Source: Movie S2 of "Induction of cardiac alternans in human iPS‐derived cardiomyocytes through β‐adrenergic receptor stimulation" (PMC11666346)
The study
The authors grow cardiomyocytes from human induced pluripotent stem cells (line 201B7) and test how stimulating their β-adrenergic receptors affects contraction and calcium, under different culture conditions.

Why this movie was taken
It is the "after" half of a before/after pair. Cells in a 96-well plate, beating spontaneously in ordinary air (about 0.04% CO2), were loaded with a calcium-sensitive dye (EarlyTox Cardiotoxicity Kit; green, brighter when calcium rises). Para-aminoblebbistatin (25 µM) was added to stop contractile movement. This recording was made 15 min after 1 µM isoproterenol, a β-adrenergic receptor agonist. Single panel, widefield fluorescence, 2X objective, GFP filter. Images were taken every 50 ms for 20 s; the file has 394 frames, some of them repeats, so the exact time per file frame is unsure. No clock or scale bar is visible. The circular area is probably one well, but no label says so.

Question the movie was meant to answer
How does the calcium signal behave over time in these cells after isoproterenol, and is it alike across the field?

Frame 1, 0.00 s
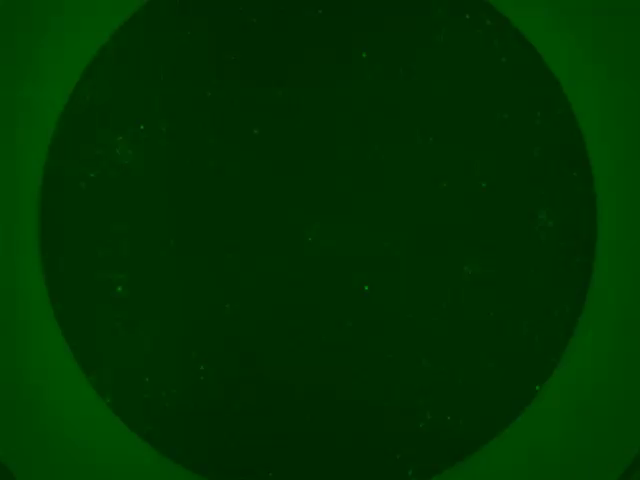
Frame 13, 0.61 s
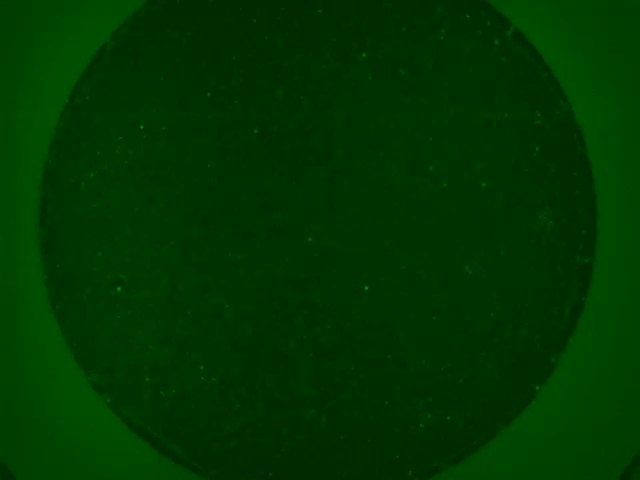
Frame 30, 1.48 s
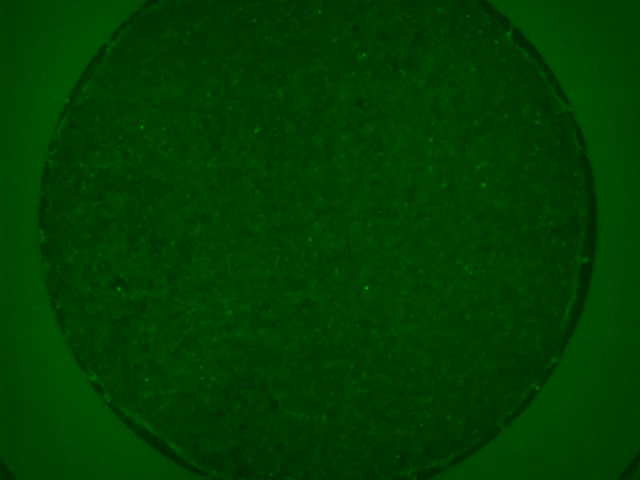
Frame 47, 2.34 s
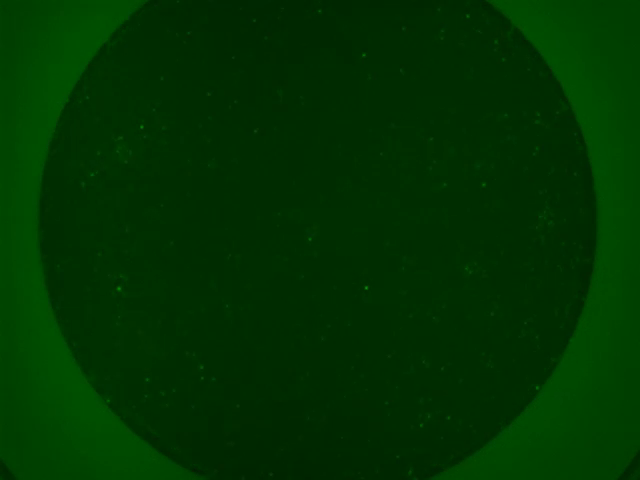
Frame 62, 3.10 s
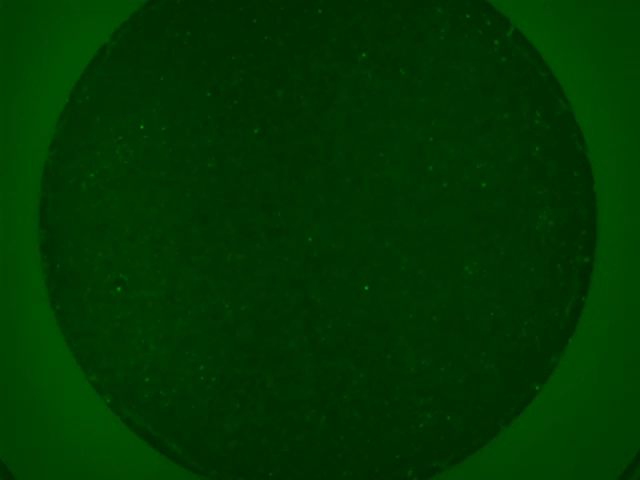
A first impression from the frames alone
Steady strong-weak calcium alternans at a slow spontaneous rate, with the weaker transients lasting longer. Frames, as measured in the notes: odd beats are about 10% taller and about 0.29 s wide at half height, and even beats are lower and about 0.34 s wide. The order is unbroken over sixteen beats and in step nearly everywhere. Cycles are about 1.22 s after strong beats and 1.30 s after weak ones. Established: alternans usually appears at fast rates, and a shorter rest normally gives a shorter action potential. Inference: subtracting the half-height widths leaves low-calcium gaps of roughly 0.93 s before weak beats and 0.96 s before strong ones. That difference is smaller than one frame, so ordinary restitution acting on the gap seems too small a cause, and the longer duration of the weak beats runs opposite to it. A calcium-driven loop is more likely: weaker release inactivates L-type current less, prolongs the action potential and delays the next beat. The pacemaker could also impose the timing. The notes found no alternation in peak height in the slow pre-drug recording.

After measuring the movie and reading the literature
Heart-cell calcium beats alternate strong-short, weak-long
After an adrenaline-like drug, one well of lab-grown human heart cells alternates between a stronger, shorter calcium pulse and a weaker, longer one, with a slightly longer wait after the weak pulse; the strong-weak pattern is the source paper's own main result, and the cause was not tested with voltage.

The cause of this alternation cannot be settled from the available movies: voltage was not recorded, and calcium was not filmed under fixed pacing. One measurement also speaks against the first reader's argument. In Movie S2 the low-calcium rest is longer before strong beats, by 0.77 frame (39 ms), in 10 of 10 bands across the well. That is the direction restitution would want, and averaging makes a sub-frame difference real. S2 alone therefore does not exclude restitution or pacemaker timing.

The pattern itself is solid. In one well, 16 of 16 transients follow a strict strong-weak order, 20.9±0.09 against 18.8±0.10 grey levels, from the same resting level. In beats untouched by repeated frames, 4 of 4 strong transients last 5.69-5.77 frames and 8 of 8 weak ones 6.51-6.70; the cycle is 23.7-24.0 frames after strong and 25.6 after weak beats. Three beats are distorted by repeated frames and produce one exception in the interval order. All ten bands alternate in phase, and the wave crosses the well alike on both kinds of beat.

It follows the drug in these movies: two of two treated calcium movies alternate, none of two untreated ones does. Treated tissue in S4 alternates strongly, ratio 0.65, with the weak transient twice as long and the next beat again delayed. There the rest before weak beats is the longer one, 15 gaps of 14.8-15.1 frames against 15 of 12.2-12.6, without overlap. In that single field, weak beats are not explained by too little rest. The paper shows force alternans under constant 1.5 Hz pacing, removed by ryanodine and thapsigargin and reduced by verapamil, but not by blebbistatin. Calcium release cycling is thus the likely driver (about 75%, inferred). The proposed link through L-type inactivation and a longer action potential is known elsewhere but untested here; the authors suggest slower SERCA uptake into a still-full store, and these movies cannot separate the two.

Most of this is already in print. Fig. 3 plots this very movie, Fig. 6c shows alternans persisting near 12 beats a minute, and Fig. 7 the longer relaxation of small beats, in force. Left over are calcium width, the alternating cycle length (visible but undiscussed in Fig. 6a,b) and S4's reversed rest. The nearest outside case is the NS5806 rabbit heart, with spontaneous, calcium-driven alternans of small calcium and long action potential. The remainder is a modest reanalysis resting on one well and one field that disagree on the sign of the rest difference.

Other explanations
(1) Repeated frames or sampling phase: <2% for the alternation. Clean beats alone show it, and so does a different microscope with no repeated frames; they do distort beats 11, 13, 15. (2) Pacemaker-imposed timing: about 8% as sole cause. For: strong beats in S2 follow the longer cycle and longer gap; imposed cycle oscillation causes calcium alternans in rat monolayers (PMC3390356). Against: the paper's force alternans persists at constant 1.5 Hz pacing. It may amplify the effect in S2. (3) Restitution over the preceding gap (voltage or calcium recovery): about 12% for S2. For: gap longer before strong in S2, by 0.77 frame (39 ms), 10 of 10 bands; being under one frame does not make it negligible after averaging. Against: the weak beat in S2 is longer after the shorter gap, opposite to ordinary action-potential restitution if calcium width tracks it (inference); gap sign reversed in S4, 15 of 15 vs 15 of 15. (4) The longer weak transient comes from slower SERCA uptake into a still-full store (authors' idea), or from NCX, rather than a longer action potential: about 40-50%, not separable here. (5) Dye compression or out-of-focus light: may understate the ratio, cannot create an alternating sequence (inference).

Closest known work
Nearest: PMC11666346, the source paper (opened): same movie, same alternans, small-beat lengthening in force; left over are calcium width, cycle length and rest gap. Next: PMC6933003 (opened passages): NS5806-treated rabbit hearts, calcium-driven alternans with small calcium and long action potential, also in spontaneous beating; verapamil made it concordant; differs in species, drug, and in having voltage. PMC10209431 (opened passages): a large calcium transient can shorten the action potential via L-type inactivation; NCX can do the opposite; paced rabbit atrial cells. PMC3390356 (opened passages): imposed cycle-length oscillation produces concordant calcium alternans in rat monolayers, the reverse causal order. PMC8539281 and PMC5582914 seen only in search results, not opened.

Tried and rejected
Sampling/repeated-frame artefact (rejected for the alternation). Out-of-phase patch at the left edge, suggested by tile ratios near 1 in a check: rejected, bands there are in phase at 0.94-0.96. Alternating wave path or speed: rejected, identical delays within 0.02 frame per band. Beat-13 map anomaly: repeated frame. 'Gap difference too small to matter': rejected as an argument. One script failed on an empty band and was rerun. In the a check plot the panel titled S5 is S3 and the one titled S3? is S5.

